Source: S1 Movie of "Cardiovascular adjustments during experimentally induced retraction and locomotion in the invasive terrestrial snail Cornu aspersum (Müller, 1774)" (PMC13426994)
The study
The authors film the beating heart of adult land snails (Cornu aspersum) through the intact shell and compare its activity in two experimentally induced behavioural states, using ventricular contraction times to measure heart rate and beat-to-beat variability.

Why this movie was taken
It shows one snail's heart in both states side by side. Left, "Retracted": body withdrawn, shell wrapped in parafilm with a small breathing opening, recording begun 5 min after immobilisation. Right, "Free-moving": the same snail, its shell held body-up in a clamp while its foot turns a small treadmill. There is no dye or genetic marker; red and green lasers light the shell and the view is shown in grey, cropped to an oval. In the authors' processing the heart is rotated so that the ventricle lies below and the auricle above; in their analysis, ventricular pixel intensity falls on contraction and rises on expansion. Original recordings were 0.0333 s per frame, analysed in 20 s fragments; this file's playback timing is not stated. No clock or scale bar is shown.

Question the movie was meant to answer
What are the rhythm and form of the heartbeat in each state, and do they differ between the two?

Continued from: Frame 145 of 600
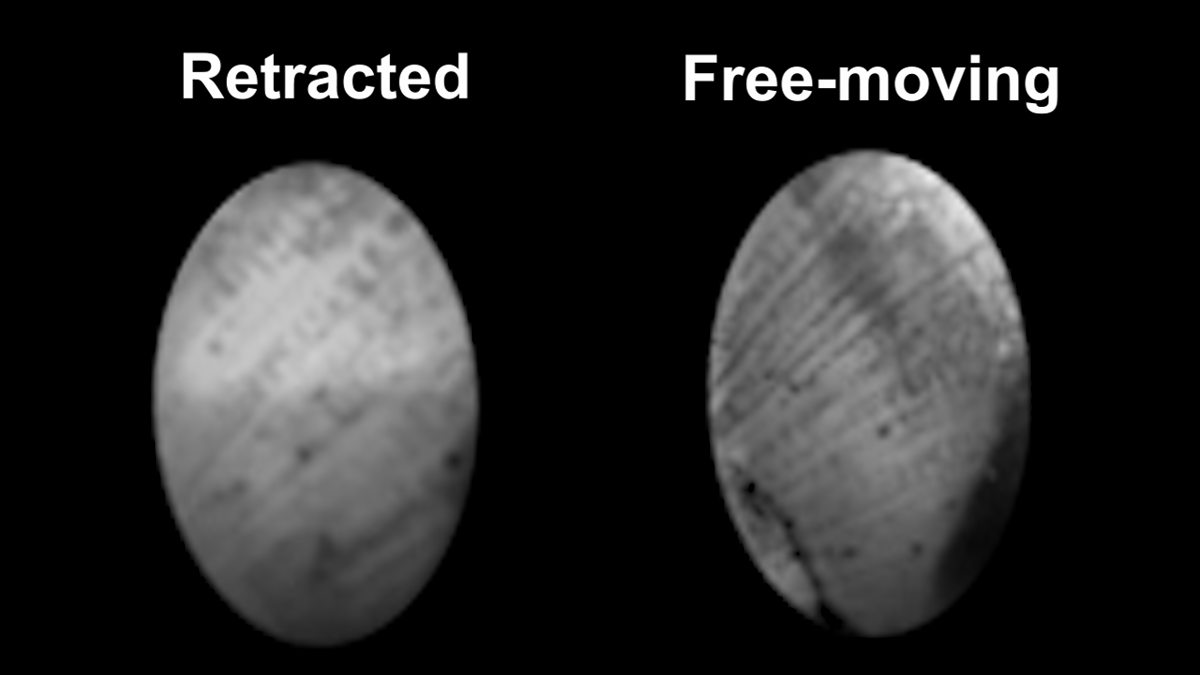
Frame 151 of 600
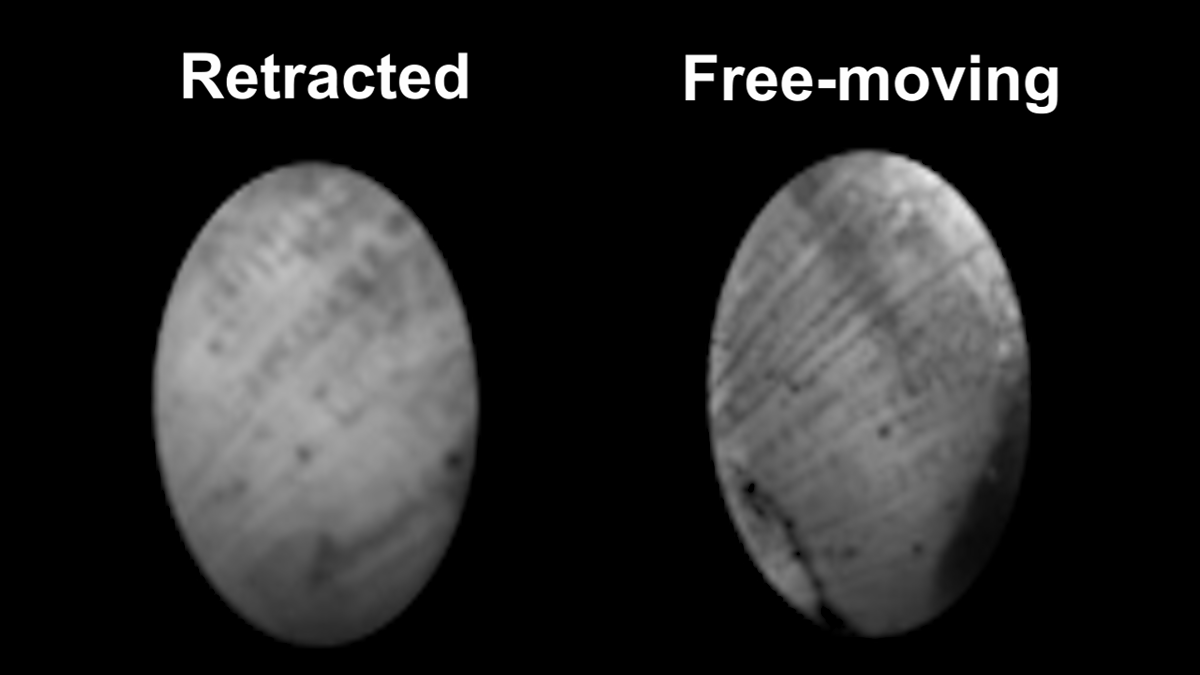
In the retracted state, the auricle delivers the main part of its third fast filling stroke. The junction leaves its late-ejection position between frames 145 and 146. The bright auricular region withdraws along one flank by frame 148 and then fades along the other, until by frame 151 little boundary remains. The ventricle brightens over the same frames, the authors' sign for expansion, beneath fixed shell specks. The repeated one-flank-first emptying suggests a consistent contraction path or a tilted junction, rather than chance. At the original interval the stroke takes about 0.2 s, against a much slower auricular refill.

The strokes centred near frames 28, 86 and 146 look alike and come 58–60 frames apart, so the retracted heart has been regular over these two intervals.

In the free-moving state, the ventricle is in mid-ejection: its flank dims steadily, while the mid-heart patch stays dim, so the auricle has not yet filled far enough to reach mid-heart.

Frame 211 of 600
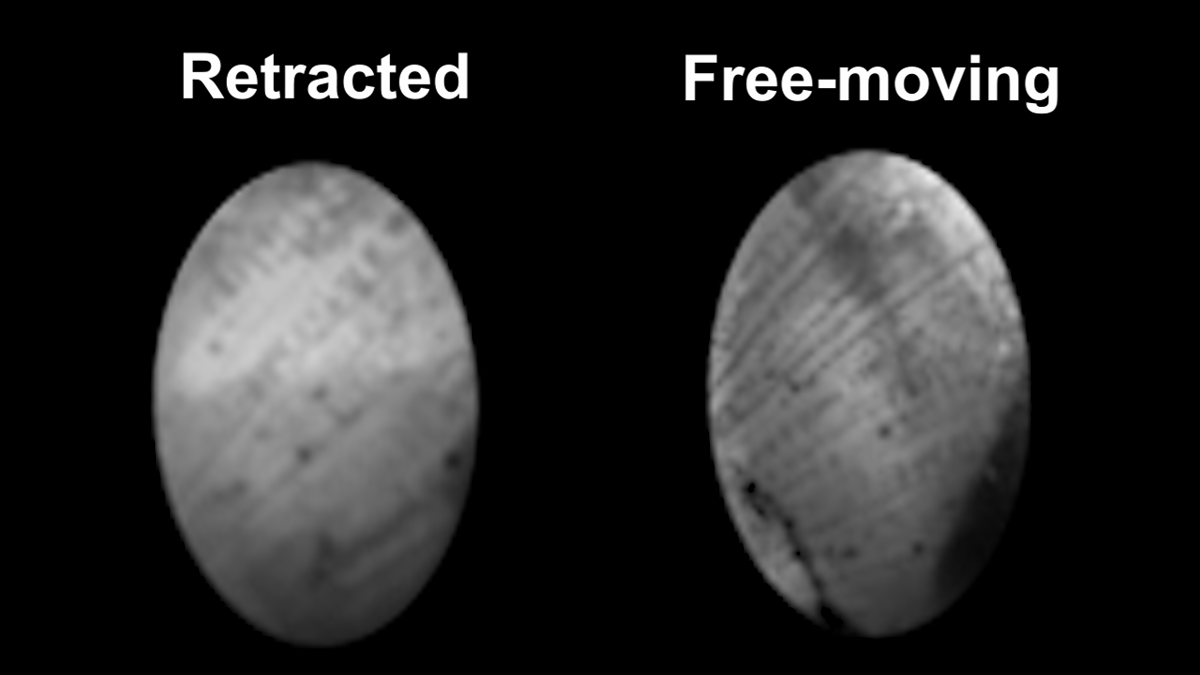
In the retracted state, the filled heart rests far longer than before, then starts its fourth ejection. After the stroke near frame 149, the ventricle stays bright and nearly unchanged to about frame 181. The auricular zone brightens only slightly by frame 191 and clearly, along one flank, by 201. By frame 211 a distinct junction crosses mid-heart and the ventricle has dimmed, so it is contracting. This pattern came about 30–35 frames after the two earlier filling strokes but now takes about 60, making this cycle roughly 80–85 frames. The beat is therefore not steady at about 60 frames, as I had suggested. Most of the added time falls in the pause, while the contraction looks much like earlier ones, which suggests delayed pacemaker firing, perhaps from inhibitory nerve input or slower filling.

In the free-moving state, the mid-heart patch brightens by frames 161–171, fades by 181 and is bright again by 211. The roughly 40-frame rhythm holds, so this heart appears faster and, so far, more regular.

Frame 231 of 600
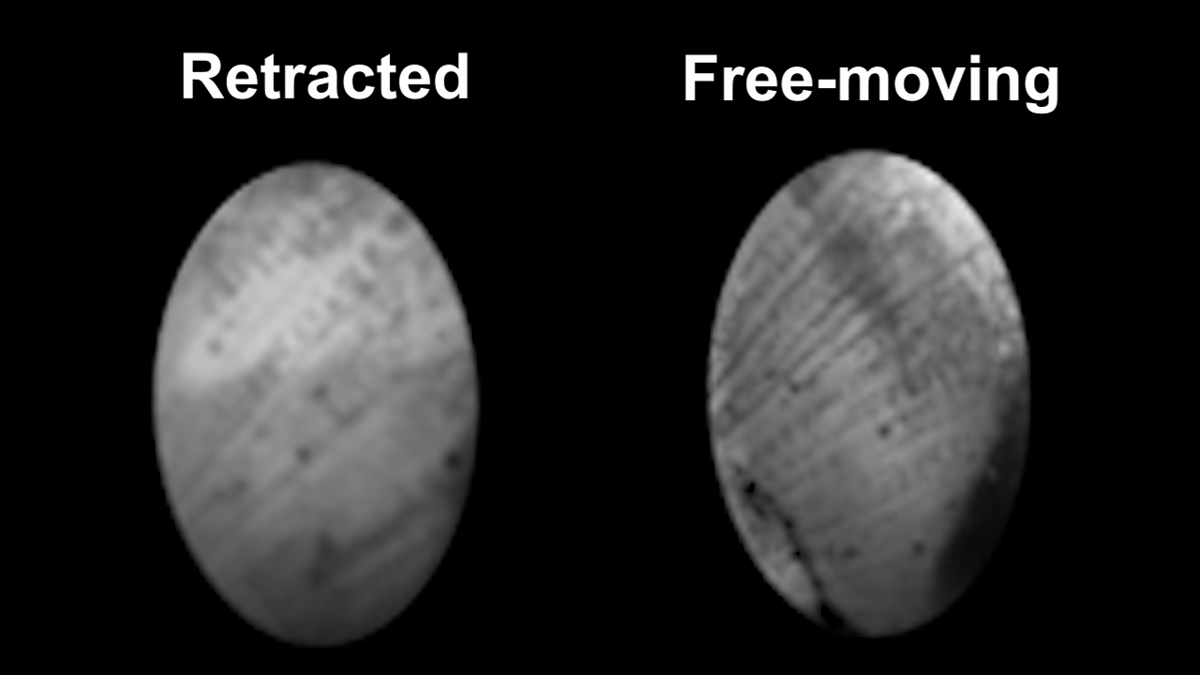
In the retracted state, the ventricle completes its delayed ejection and the auricle then refills it in another fast stroke. The junction advances to its furthest point by about frames 221–224 and stays there through 228, while the ventricle remains dim. By frame 231 the bright auricle has pulled back, further along one flank, and the ventricle has brightened beneath the fixed shell specks. The previous stroke was centred near frame 146, so this cycle took about 85 frames, compared with roughly 60 before. The junction crossed mid-heart about 25 frames before the stroke, against 22–26 in earlier beats. Once under way, ejection therefore runs near its usual pace, although the first ventricular dimming was more drawn out, and most of the extra time lies in the pause. This favours a later pacemaker trigger over a weaker contraction, but does not show whether nerves or filling caused the delay.

In the free-moving state, the auricle empties again: the mid-heart patch fades by frames 219–221 as the ventricular flank brightens, and by frame 231 the next ejection has begun. Strokes near 54, 93, 134, 174 and 219 are 39–45 frames apart, so this heart remains faster and steadier, although its latest cycle is the longest.

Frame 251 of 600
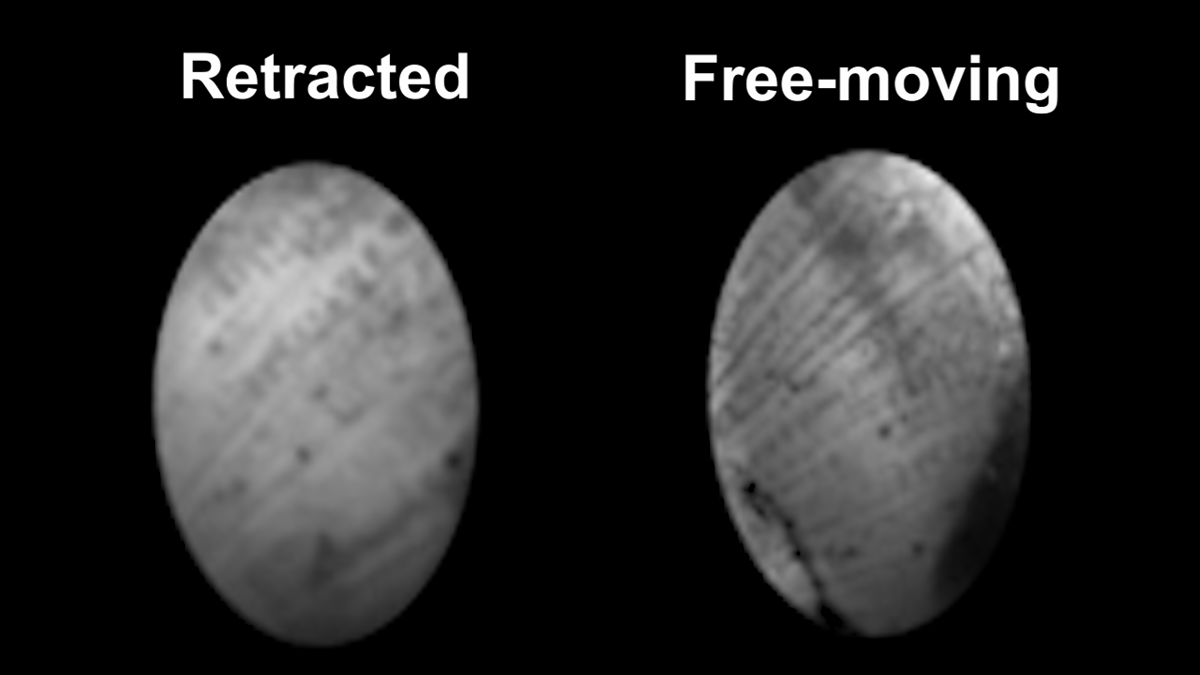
In the retracted state, the auricle finishes its stroke and the heart settles into its filled pause. The bright auricular region fades along one flank by frame 234, then the other by 238, as the ventricle brightens (the authors' sign for expansion) beneath fixed shell specks. The stroke takes roughly 0.3 s at the original interval and keeps the one-flank-first order of earlier beats. It seems less complete, however: the auricular end stays lighter and the ventricle brightens less than after the strokes near frames 86 and 146, perhaps because the auricle empties less, though a small tilt could look similar. By frame 251 the auricular flank has lightened again while the ventricle hardly changes from about 241, so the auricle is probably topping up without a ventricular contraction. This pause is still too short to tell whether the next beat will be delayed.

In the free-moving state, the ventricle ejects and the auricle refills. The ventricular flank dims from about frame 227 to 251, while the mid-heart patch stays dim through about frame 244, then brightens with tissue toward the auricle. This ejection looks slower than the earlier ones, so the beat may be lengthening slightly.

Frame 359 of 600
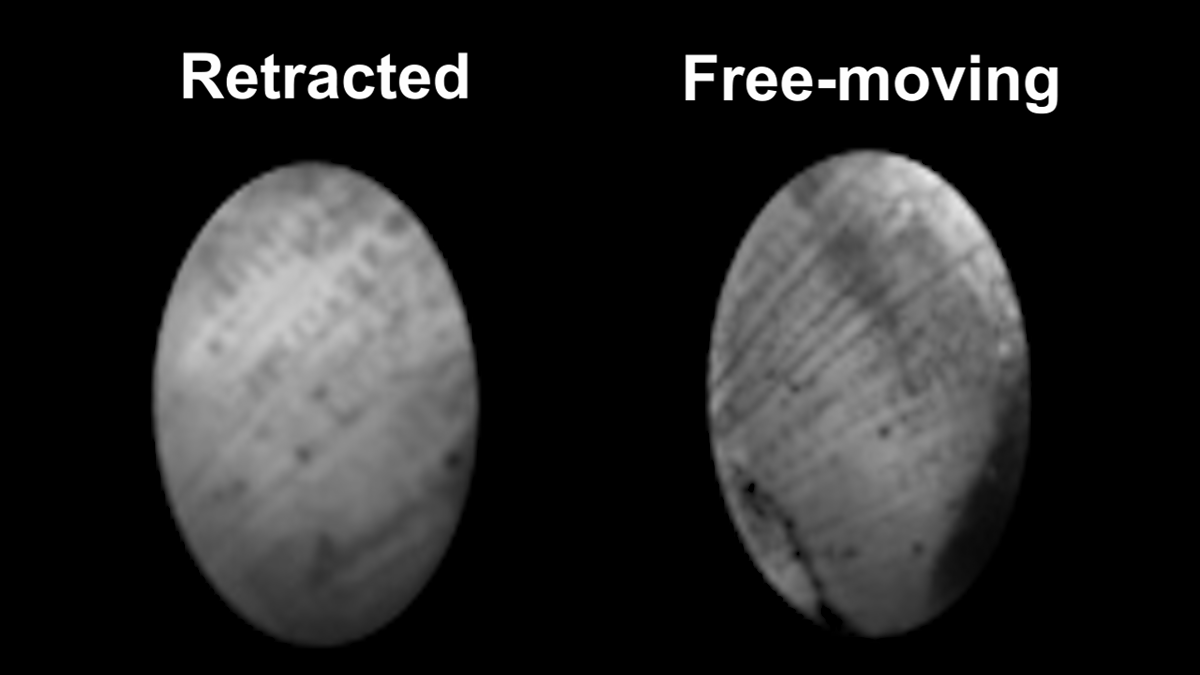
In the retracted state, the heart stands still in one very long filled pause before its next beat. The ventricle stays bright and steady from before frame 251 to about 344, some 3 s at the original interval, with no beat in between. The auricle also stays light, so hemolymph probably waits in both chambers. From about frame 345 the ventricle dims, the authors' sign for contraction, and by frame 359 it is about halfway through its ejection, with the auricular zone brighter and a faint junction along one flank. Together with the delay before frame 211, this shows that the irregularity lies mainly in when the beat is triggered. Inhibitory input or pressure changes from withdrawal could hold it back, but neither is visible. Mussels also stop and restart their hearts spontaneously (PMC5155536).

In the free-moving state, the heart keeps beating throughout. The auricle empties into the ventricle near frames 268, 315 and 355, each time with a collapse of the mid-heart patch and a brightening of the ventricular flank. The first two of these cycles took about 47–49 frames and the last 40, so this rhythm drifts a little but never stops.

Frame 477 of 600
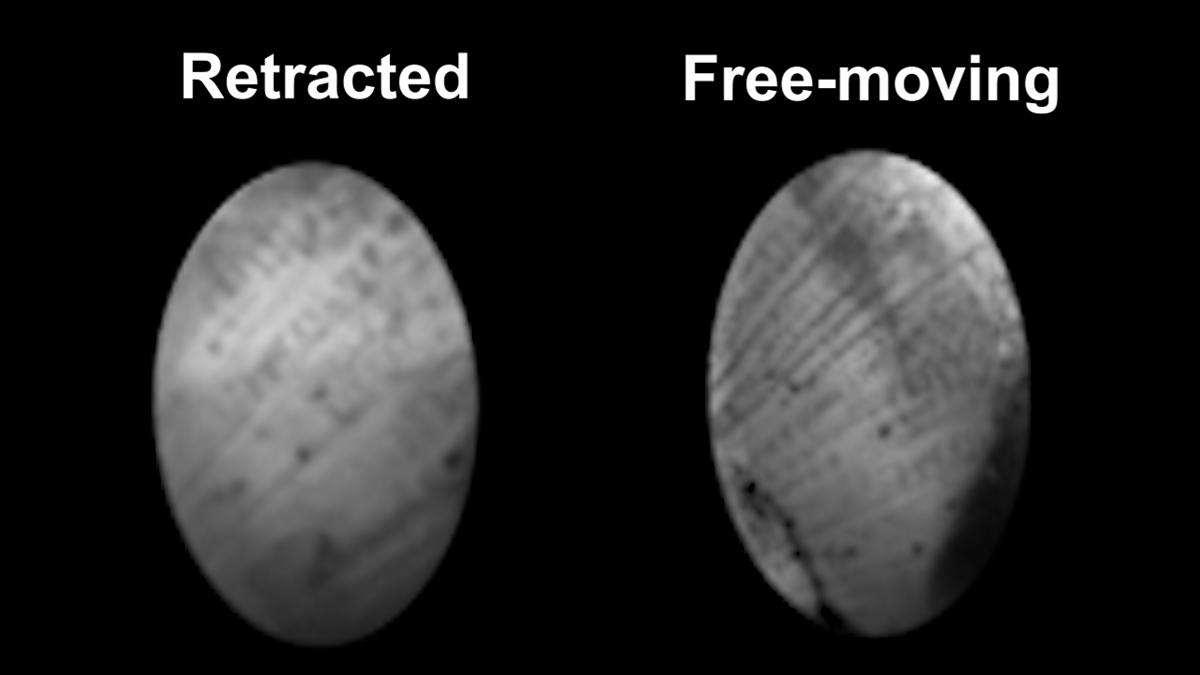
In the retracted state, the heart leaves its long pause with a short-reaching beat and then returns to its shorter cycle. The ventricle finishes its delayed ejection by about frame 382, but the junction stops clearly short of where it stops in other beats. The auricle refills the ventricle near frame 390, and a new ejection starts about 10 frames later and runs to about frame 441, when the junction reaches at least as far as in the earlier beats. The next filling stroke, near 446, comes only 56 frames after the last. By frame 477 the ventricle is already well into another ejection. The long pauses are therefore intermittent rather than a steady slowing. The weak beat followed by a full one suggests that contraction can also vary a little, perhaps because inhibition or poor filling lingers after the pause.

In the free-moving state, the auricle keeps emptying into the ventricle in quick strokes near frames 393, 435 and 475. With the stroke near 355 these are 38–42 frames apart, so the slightly longer cycles seen earlier have passed.

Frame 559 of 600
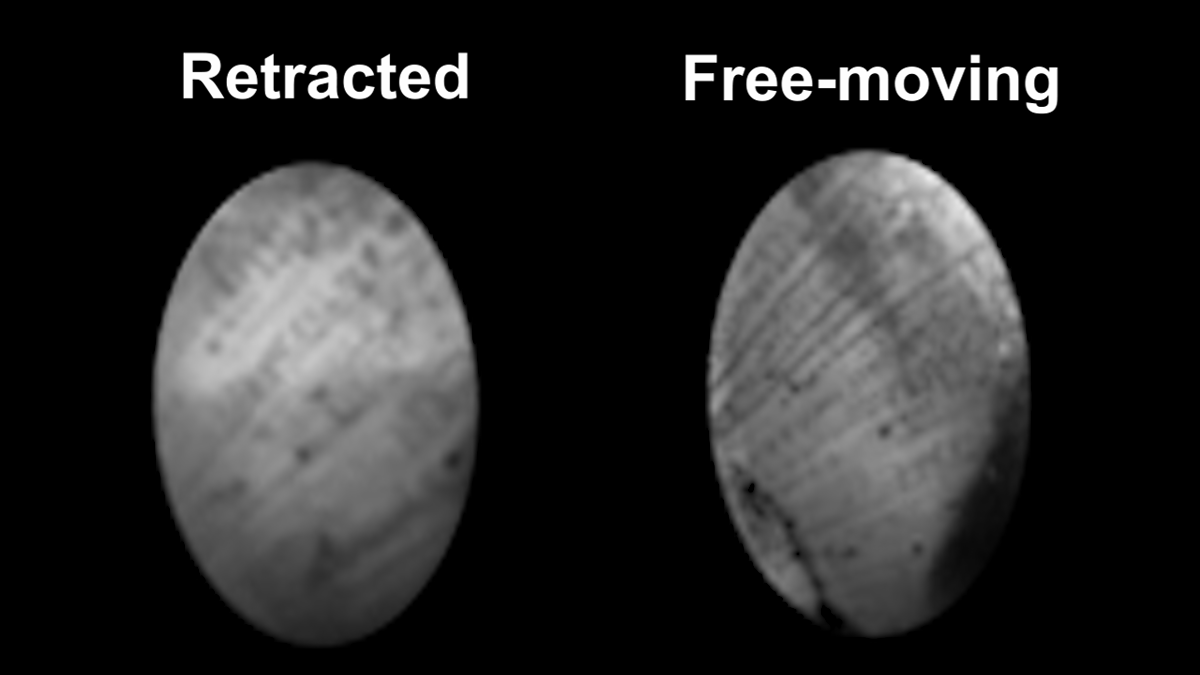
In the retracted state, the heart keeps its shorter cycle through two more beats. The ventricle ejects to about frame 497, dimming as the junction reaches far toward the ventricular end. The auricle then empties quickly, so that by frame 507 the ventricle is bright and the boundary almost gone. The ventricle starts to dim again by about frame 514 and contracts to about 547, while the auricle refills alongside it. By 559 the junction is already retreating and the ventricle brightening: the next filling stroke is under way. Successive strokes near frames 446, 503 and 559 are 56–57 frames apart, with no long pause, as expected if the pacemaker delay comes and goes. The junction stops slightly short in the second beat, although both beats took nearly the same time, so a small change in reach need not come from a shorter fill.

In the free-moving state, the auricle empties into the ventricle near frames 518 and 558, after the stroke near 475. These intervals are about 43 and 40 frames, so the beat stays close to its usual cycle of some 40 frames.

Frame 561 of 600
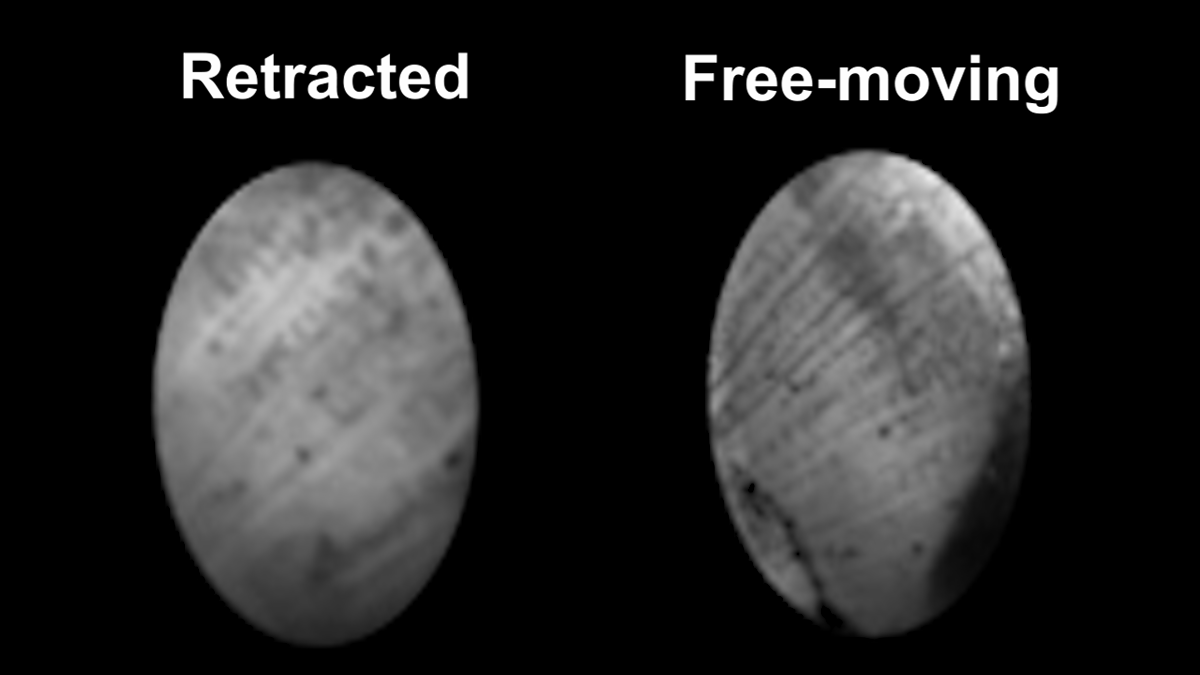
In the retracted state, the auricle is in the fast part of its filling stroke, emptying into the relaxing ventricle. The junction pulls back a little from frame 559 to 560. By 561 the bright auricular region has vanished along one flank and mid-heart but persists along the other, while the ventricle brightens (the authors' sign for expansion) beneath fixed shell specks. The last step looks sudden partly because the file appears to skip an original frame there, so the auricle probably empties at a steady fast rate, over about 0.1 s, rather than accelerating abruptly. This is still far quicker than the preceding refill, which favours an active auricular contraction over slow passive filling, and the one-flank-first order matches earlier beats.

The stroke follows the previous one, near frame 503, by about 57 frames, the usual shorter cycle.

In the free-moving state, the ventricle has just finished filling: its flank is at its brightest and the mid-heart patch is dim, so the auricle has probably emptied and the next ejection is about to begin.

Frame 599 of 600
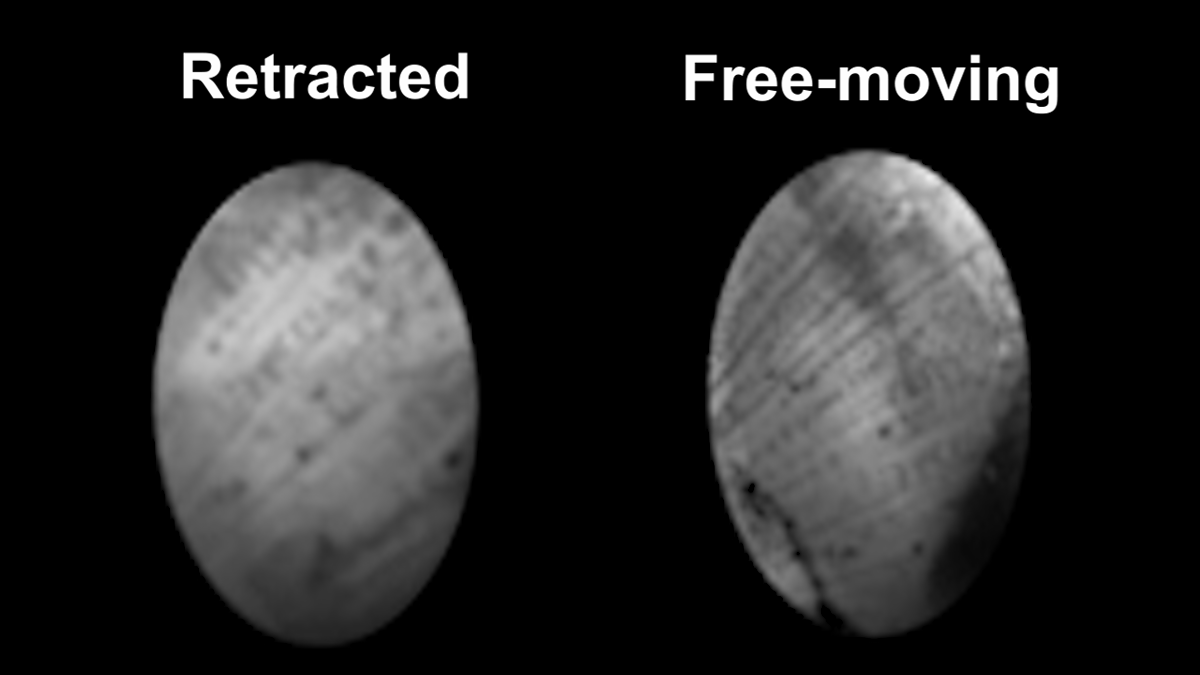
In the retracted state, the auricle completes its fast emptying, and the ventricle soon starts another ejection. The ventricle is brightest at about frame 567 and dims from about 573, so the filled pause is short. The auricular zone brightens by 586–593, and by 599 a distinct junction crosses the heart and the ventricle is well dimmed, the authors' sign for contraction. This comes about 40 frames after the stroke near 560, as in the shorter cycles, so no long pause has returned.

In the free-moving state, the ventricle ejects from about frame 565 to 591 and is starting to refill by 599. The mid-heart patch stays dim to about 574 and brightens by 586–599 as the auricle refills, consistent with a cycle near 40 frames.

Over the clip, the retracted heart beats more slowly: every 56–60 frames in its shorter cycles (30–32 beats per minute at the original interval), with two long cycles of about 85 and 159 frames. The free-moving heart beats about every 42 frames (43 per minute) and never pauses. Both fill fast and eject slowly, but ejection takes longer in the retracted state, so the slowing is not all in the pauses. Pacemaker timing probably varies, perhaps under nervous control. One animal cannot show a general effect.

